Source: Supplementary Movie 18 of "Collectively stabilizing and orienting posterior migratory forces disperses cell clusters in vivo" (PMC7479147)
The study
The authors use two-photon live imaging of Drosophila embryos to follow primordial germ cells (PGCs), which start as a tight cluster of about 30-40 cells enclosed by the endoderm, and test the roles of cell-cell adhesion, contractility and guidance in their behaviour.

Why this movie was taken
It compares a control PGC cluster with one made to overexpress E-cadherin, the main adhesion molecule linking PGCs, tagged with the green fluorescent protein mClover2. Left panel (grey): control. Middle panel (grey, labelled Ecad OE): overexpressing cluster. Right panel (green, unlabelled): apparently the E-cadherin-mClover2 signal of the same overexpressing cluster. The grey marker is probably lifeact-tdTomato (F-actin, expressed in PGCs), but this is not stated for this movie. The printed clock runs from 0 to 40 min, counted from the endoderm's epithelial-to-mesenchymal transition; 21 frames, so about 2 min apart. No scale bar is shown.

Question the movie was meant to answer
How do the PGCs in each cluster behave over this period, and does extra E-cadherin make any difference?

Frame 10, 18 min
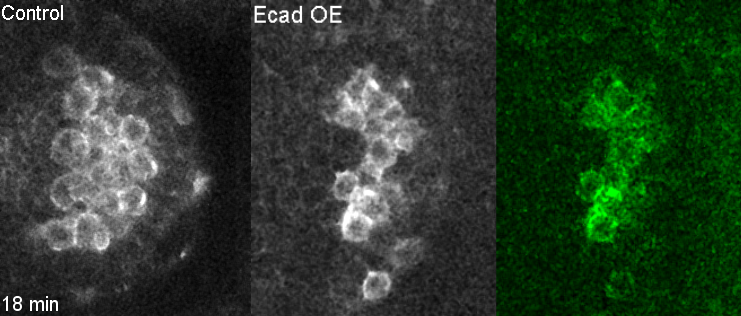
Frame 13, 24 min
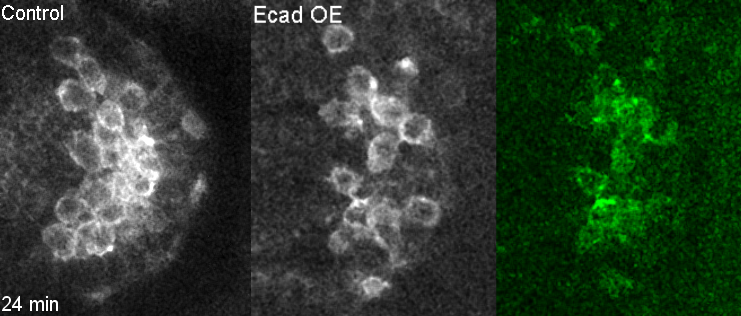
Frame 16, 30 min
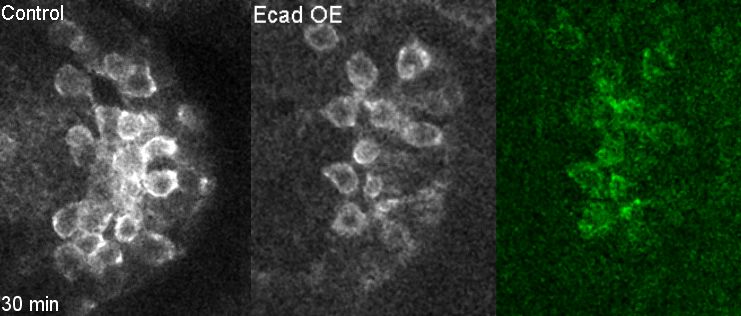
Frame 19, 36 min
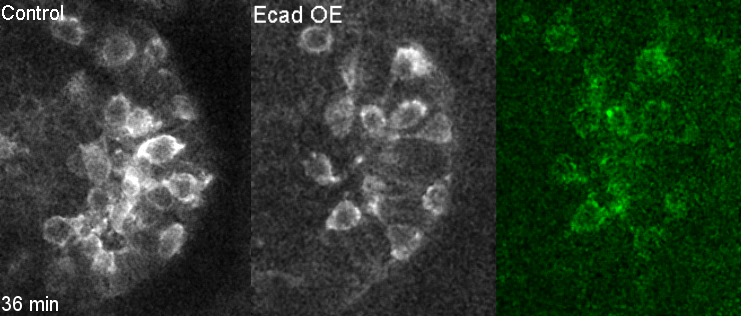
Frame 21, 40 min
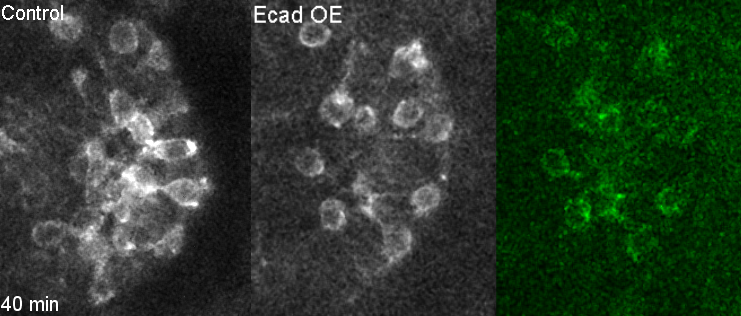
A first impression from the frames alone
Extra E-cadherin does not hold the PGCs together, and isolated cells still carry it. Seen: the overexpressing PGCs open a gap at the neck by 20-22 min, are widely spread by 36-40 min, and several single cells still have an E-cadherin-mClover2 outline. The control keeps a connected core. Known: E-cadherin links PGCs, and its loss is thought to help separation. Inference: complete removal of E-cadherin from the surface is probably not needed to separate; force, catenin uncoupling or local weakening may be enough. With one embryo per condition, faster dispersal is not shown.

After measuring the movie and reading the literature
Germ cells separate despite extra adhesion protein
In the one fly embryo shown with extra E-cadherin, the germ cell cluster still breaks apart and all 8 separated-looking cells measured keep the protein around their outline, as the source paper already reports from five embryos.

Untested first: this movie cannot show why the cells separate, whether total surface E-cadherin exceeds control, or whether cells isolated in this plane are isolated in 3D.

Primordial germ cells in the fly embryo begin as a ball joined by E-cadherin and must come apart to cross the gut wall. The reader noticed that a cluster loaded with extra E-cadherin still falls apart and that single cells keep the protein on their outline. Both are real in the one embryo shown.

In the overexpressing panel the largest connected mass drops from over 90% of marked area to about half at 20-22 min and a fifth at 40 min, while the control keeps about 87%. The gap is less sharp than described: it depends on threshold and is partly bridged again at 26-28 min. At 40 min, 8 of 8 hand-picked cells have a green rim well above 400 background rings (z 5.6-12.3), about four of them clearly isolated in the plane; 6 of 6 at 34 min and 4 of 4 at 26 min agree. Green varies at matched red, so pure bleed-through is unlikely.

Against a simple 'retained' reading, green falls about 30% relative to F-actin. The Neuroglian tag in Movie 19 ends similarly lower, so bleaching or tag turnover is likely, but partial loss is not excluded. In Movie 16 one wild-type cell keeps endogenous tagged E-cadherin through separation. The connectivity measure finds wild-type dispersal and its absence in tre1 in Movie 1.

The inference that complete removal of E-cadherin is unnecessary is sound, and it is the source paper's own conclusion, in the abstract and a section heading. Figure 6 shows this comparison with the green channel, counts transmigrated cells in five embryos per condition, follows endogenous E-cadherin, and shows the construct flattens tre1 germ cells. Adhesion-dead or alpha-catenin-fused forms were not found in what I read. Pulling force as the cause is an inference the authors acknowledge.

The panels look as if extra E-cadherin speeds dispersal. One embryo per arm, one plane and a control with 1.7 times more marked area cannot show that, and the paper's counts end slightly lower in the overexpressors. A 2026 study with the same fly line reports faster midgut exit in fixed embryos. That disagreement over rate is the only live question, and both sides are in print.

Caution: the movie description puts endoderm EMT at about 20 min; the legend counts from EMT.

Verdict: confirmed, correctly interpreted, already in the source paper.

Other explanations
1) Tagged protein not adhesive or not raised (5%). Against: flattened tre1 PGCs and increased germ-cell staining with the same line. The movie alone cannot test it.
2) Green rims are bleed-through (3%). Against: variable green at matched red. For: green and red correlate, 0.80 falling to 0.54. No control without mClover2 is available.
3) Local weakening or catenin uncoupling while surface protein is kept (20%, compatible with the main view). Untested.
4) Timed fall of the tagged protein frees the cells (7%). For: green/red falls to 0.46. Against: it is still 0.63 at 20 min when the gap opens, and Neuroglian-mClover2 falls too. The Movie 16 cell keeps its signal, but that mean was taken over thresholded pixels, which hides modest loss.
5) Wider spread in OE than control is plane, cell number or staging (60%) rather than true acceleration. For: the control starts with 1.7 times more marked area; Movie 1 WT breaks up to 0.32 without OE. Against: OE looks more fragmented in both OE movies, and PMC13273321 reports faster exit.

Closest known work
PMC7479147 (source, opened): same experiment, result and inference, with counts. Nothing in the finding is left as new.
PMC13273321 (PNAS 2026, opened): same E-cadherin-mClover2 line; fixed embryos about 5 h after laying; more germ cells out of the midgut than in controls. Same: extra E-cadherin does not hold PGCs back. Differs: reports acceleration and heterotypic traction, not separation of PGCs from each other.
PMC4838233 (chick, opened): E-cadherin overexpression does not stop gastrulation EMT.
Kunwar et al. 2008 JCB (PMC2557050, could not be opened): reduced E-cadherin separates PGCs early, known only through the papers above.

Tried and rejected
Timing the neck gap as a precise event: threshold-dependent and partly closes at 26-28 min. Reading the falling green/red ratio as E-cadherin removal: the Neuroglian tag falls too. Reading the panels as faster dispersal: unequal starting area, single planes, and the paper's counts. Using Movie 19 for timing: the OE cluster is already stretched at 0 min, and its control is noisy (0.54 to 0.91 between 30 and 40 min). Not run: automatic cell picking, 3D isolation, total E-cadherin against control (no such channel in the control panel).

